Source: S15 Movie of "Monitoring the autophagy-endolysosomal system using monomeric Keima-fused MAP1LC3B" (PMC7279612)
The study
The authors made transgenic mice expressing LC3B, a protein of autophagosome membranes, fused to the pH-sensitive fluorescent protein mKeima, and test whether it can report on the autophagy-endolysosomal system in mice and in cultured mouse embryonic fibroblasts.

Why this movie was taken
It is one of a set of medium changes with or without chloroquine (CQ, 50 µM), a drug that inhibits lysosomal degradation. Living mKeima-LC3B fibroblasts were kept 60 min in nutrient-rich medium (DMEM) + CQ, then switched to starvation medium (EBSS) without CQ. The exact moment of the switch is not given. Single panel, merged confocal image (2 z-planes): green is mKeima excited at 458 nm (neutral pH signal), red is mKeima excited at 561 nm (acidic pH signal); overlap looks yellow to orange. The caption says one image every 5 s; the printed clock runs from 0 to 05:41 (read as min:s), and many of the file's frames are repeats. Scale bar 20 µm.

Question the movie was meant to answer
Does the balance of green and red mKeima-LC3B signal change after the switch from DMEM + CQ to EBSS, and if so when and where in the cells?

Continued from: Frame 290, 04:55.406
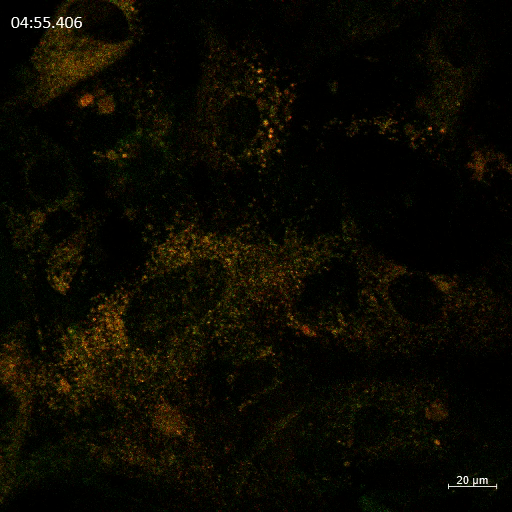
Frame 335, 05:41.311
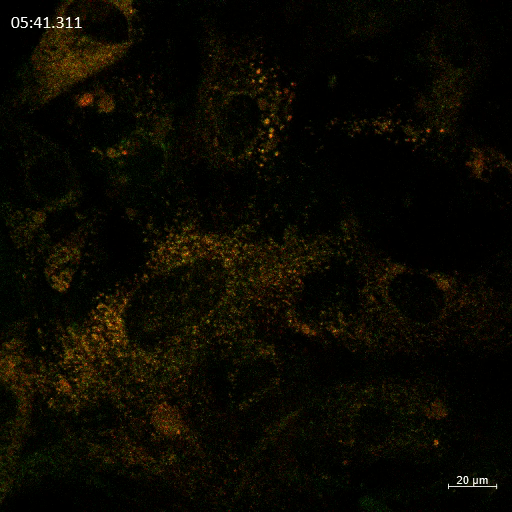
The cells end the movie still in the partial acidic shift, now held for about four minutes. The brighter paired body leans slightly further toward acid, while the puncta beside the neighbour's nucleus, the short cluster and the evenly labelled cytoplasm stay within their usual flicker. None of this shows a renewed phase of lysosomal recovery.

Over the whole movie, the balance climbs continuously from about 46 s, passes its halfway point at about 58-71 s in different cells and compartments, and is about 90% complete by roughly 70-97 s. If the early jumps mark the medium change, the response followed within tens of seconds, plausible for chloroquine leaving and V-ATPase pumping. It is not confined to compact bodies: the evenly labelled cytoplasm shifted almost threefold, as much as most of them, so cytosolic pH probably contributes. What does distinguish some compartments is the slow later creep, clearest in the paired bodies and the puncta-bearing cell, while the evenly labelled cytoplasm stays flat without fading. Bleaching is thus an unlikely explanation, but depth drift may add to the creep. No build-up of new neutral puncta shows starvation-induced autophagosomes.

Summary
These fibroblasts carry mKeima-LC3B, which is mostly cytoplasmic until autophagosomes deliver some of it to lysosomes. There, V-ATPase pumping normally favours its acidic signal; chloroquine buffers the lumen and hinders delivery. From 0 to about 41 s the neutral-pH signal dominates (acidic-to-neutral ratio about 0.5), and puncta and larger bodies carry both signals. From about 36 to 66 s, brightness and nuclear outlines jump, and at 50.947 and 56.053 straight boundaries cross several cells, so the specimen or focus was disturbed, probably by the medium change. The ratio climbs from 45.857, is half-way at about 58-71 s depending on the structure, is about 90% complete by 01:11-01:37, and ends near 1.2 across the sheet. Compact bodies, grainy reporter and evenly labelled cytoplasm all shift two- to threefold. Afterwards the cytoplasm stays flat, while the paired bodies and one puncta-bearing cell creep slightly further. Chloroquine leaving lysosomes probably contributes, but a whole-cell response must be added. Most puncta keep their places, and no build-up of new neutral puncta shows starvation-induced autophagosomes.

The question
Yes: the balance moves clearly from neutral toward acidic and stays there; compare 00.00000 with 01:16.412, 01:36.788 and 05:41.311. It happens almost everywhere. The final acidic share is highest in the paired larger bodies, the right-margin cluster and the large rounded body; the evenly labelled cytoplasm shifts as strongly from a lower start, and the dim cell doubles its ratio but remains neutral-leaning. The switch time is not given. Similar dimming and jumps accompany the change in the study's companion movies, so the switch probably fell at about 31-46 s, and the shift followed within tens of seconds. Those companions help with the cause. A change from DMEM + CQ to EBSS + CQ leaves the balance almost unchanged once dimming recovers, and DMEM + CQ to DMEM raises it only slightly (about 0.5 to 0.6), whereas drug-free DMEM-to-EBSS switches raise it quickly and reversibly, diffuse cytoplasm included. The large shift here thus appears to need starvation medium and absence of chloroquine together, although each companion is a single field. Lysosomal re-acidification still cannot be proven without a lysosomal marker and pH calibration.

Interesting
1. The evenly labelled cytoplasm shifts almost threefold with the compartments (00.00000 versus 01:36.788). A cytosolic pH fall, perhaps from the new medium, or many unresolved acidic vesicles could cause this. I am confident of the shift, unsure of its cause. Bleaching is unlikely, because this cell then holds its brightness for four minutes. The lack of a shift in EBSS + CQ argues against a simple optical effect of the switch. Untargeted mKeima, a cytosolic pH sensor and pH-clamped cells could separate the possibilities.

2. The response goes beyond undoing chloroquine. A companion DMEM-to-DMEM movie shows what looks like the same field without the drug, at a ratio of about 0.75, between the start and end values here. In fibroblasts, amino acid starvation promotes V-ATPase assembly and lowers lysosomal pH, measured after 1 h (PMC9385660). Whether this can act within a minute is a guess; following V-ATPase subunits and lysosomal pH through the switch, with or without bafilomycin A1, would test it.

3. Compartments and cells respond unequally: some perinuclear puncta stay mixed, the dim cell stays neutral-leaning, and only some bodies creep further after 01:36. Chloroquine load, V-ATPase activity or fusion with lysosomes may differ. I am moderately sure, because depth drifts and small puncta are noisy. The round bodies, up to about 10 µm, could be swollen endolysosomes, engulfed debris or cell fragments. Tracking in 3D with LAMP1 and a fluid-phase tracer would address both points.

